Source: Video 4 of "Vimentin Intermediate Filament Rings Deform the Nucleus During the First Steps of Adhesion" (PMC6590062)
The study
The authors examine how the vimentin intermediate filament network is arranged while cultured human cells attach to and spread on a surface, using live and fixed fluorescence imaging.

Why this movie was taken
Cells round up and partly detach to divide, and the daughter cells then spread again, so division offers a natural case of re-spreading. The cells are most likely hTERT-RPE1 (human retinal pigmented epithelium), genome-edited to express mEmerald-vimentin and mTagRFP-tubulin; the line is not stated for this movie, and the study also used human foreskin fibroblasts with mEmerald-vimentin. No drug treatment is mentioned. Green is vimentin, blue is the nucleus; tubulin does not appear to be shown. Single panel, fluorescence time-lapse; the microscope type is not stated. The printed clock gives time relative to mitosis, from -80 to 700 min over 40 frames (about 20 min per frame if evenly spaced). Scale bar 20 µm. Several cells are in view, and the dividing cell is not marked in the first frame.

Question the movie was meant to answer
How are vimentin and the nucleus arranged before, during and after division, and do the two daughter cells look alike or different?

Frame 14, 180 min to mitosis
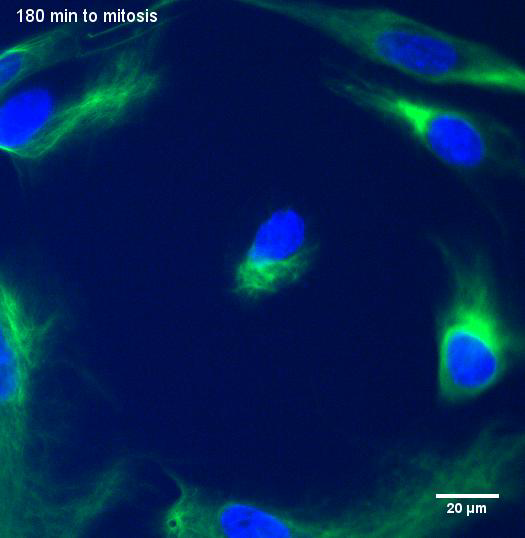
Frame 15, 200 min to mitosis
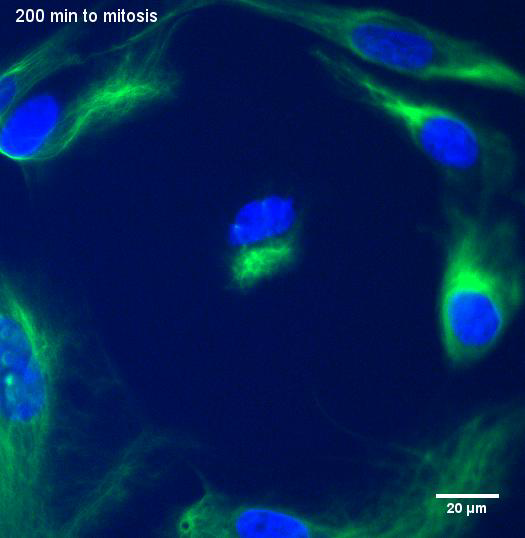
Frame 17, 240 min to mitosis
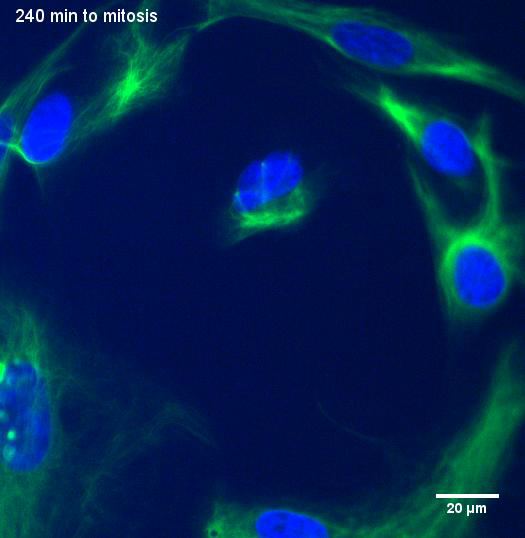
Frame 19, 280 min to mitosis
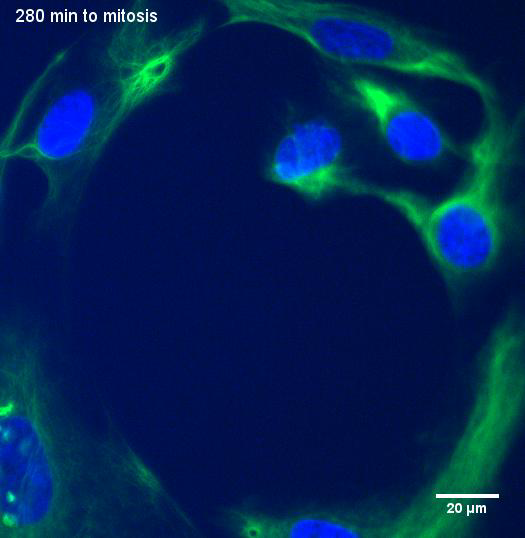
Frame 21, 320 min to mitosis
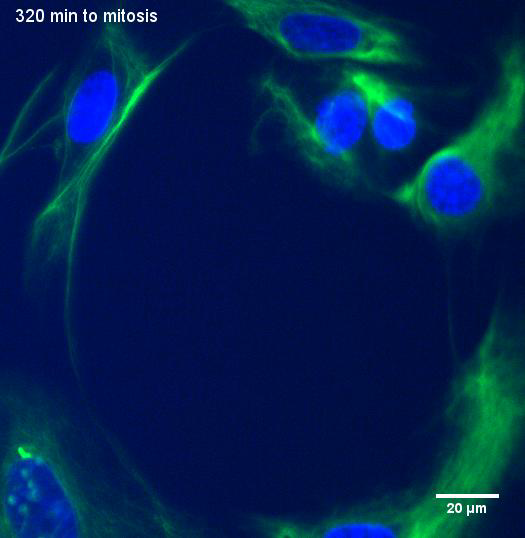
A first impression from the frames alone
Reversible nuclear creases appear and vanish with vimentin strands. Seen: strands cross the poor daughter's nucleus from 200 min, with creases, lobes and a serrated edge along them. By 340 min both strands and creases are gone although the network is still one-sided. The older daughter is notched under a band at 320 min. Inference: loops under tension from a mass on the opposite side may cinch the nucleus, so strand tension rather than absence of a cage would set deformation. Filaments settling into intrinsic folds remain possible.

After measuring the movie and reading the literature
Vimentin rings briefly dent a newborn cell's nucleus
In one of two daughter cells, thin vimentin strands cross the nucleus and its edge is notched beside them for about two hours before both fade, which is a main result of the source paper; whether the strands cause the notches is untested here.

In this movie one cell divides and its daughters spread again. In 1 of the 2 daughters the vimentin stays as a one-sided mass beside the nucleus. From about 200 to 300 min after mitosis fine strands from that mass cross the nucleus, whose edge is notched beside them. By 340-360 min both have largely faded while the network remains one-sided.

The pixels support this for one nucleus. Indentation matches vimentin along the outline in 5 of 6 frames from 15 to 20; the pooled match holds at three outline cuts and three colour-bleed corrections and is absent in frames 22-29. Notches are about 0.5-0.8 µm deep. Internal crease lines are unreliable because green leaks into blue, but edge notches appear in the separate nucleus panel of Figure 3B.

Several results narrow the claim. The nucleus is already non-convex at 140-160 min, and its dents align with the vimentin mass in frames 11-13, more strongly than during the strand period (r 0.40-0.76). Frames 14 and 17 show no match. Solidity recovers little, and strand contrast returns to 0.30 late without notches. The edge daughter's shallow notch appears as two cells touch and matches in frames 21, 22 and 24 but not 23.

The favoured reading (about 75%) is that vimentin, knot first and then rings, presses on the nucleus and later slackens. Video_3 shows a bundle splitting one nucleus into lobes that merge as it goes. All three other movies show indented nuclei with knots, but only one shows clear reversal and none a division. Strand-first order is not shown: in Video_2 the nucleus bends before a thin strand is visible, although the saturated knot could hide one. Cause, tension and linkers are untested.

The finding is in the source paper. Its title says that rings deform the nucleus, Figure 3B marks three rings on this same cell, and Figure 2A and Supplementary Figure 3 show alignment and recovery. The Conclusion proposes force from knot rearrangement. Other work links vimentin to nuclear grooves and concavities.

What remains is slight: 2 of 2 other nuclei with late crossing strands show no significant notch match. Some shallow indentations do sit at strands on the neighbour, and without depth information the strands may simply lie above these nuclei.

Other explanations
Filaments settle into pre-existing folds: about 15%. For: non-convex at 140-160 min; Video_2 bends before a thin strand is visible. Against: the three notches of frames 16-18 sit at strands and go with them; Video_3 lobes merge as the bundle leaves.
Focus, tilt or contact during migration: about 7% for the main episode; the nucleus meets its neighbour around frames 19-21. For the edge daughter this remains open, since its notch appears with that contact.
Compression or colour bleed: about 3% as the whole explanation; it accounts for some internal lines, not edge notches (result unchanged with 0, 0.17 or 0.30 green subtraction).
Microtubule pulling: untested; no tubulin is shown, and the paper finds tubulin in rings possible, not necessary.

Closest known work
PMC6590062 (opened): source and nearest; same cell, rings, alignment and reversibility, so nothing substantial is left as new. PMC7590159 (opened, passages): vimentin bundles coaligned with grooves in about half of 3T3 nuclei; not about division; it cites ring/groove work in pancreatic cancer cells. PMC11647624 (opened, passages): vimentin at nuclear concavities in MDA-MB-231, shape restored by vimentin depletion and partly by plectin depletion; not transient rings. PMC6744490 (abstract only): vimentin at the mitotic cortex. Kamei 1994: cited in the source, not opened.

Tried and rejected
Otsu solidity was replaced by a version with 0.17 green subtraction. The 0.7-cut solidity was dropped because chromatin texture breaks the mask. Hoechst dips under strands were not used because of chroma compression. The claim that alignment is limited to the strand period was tested and rejected. The order test in Video_2 did not favour strands first, and its nucleus threshold is affected by saturation and drifting brightness. Five searches found no other report of rings in daughter cells.

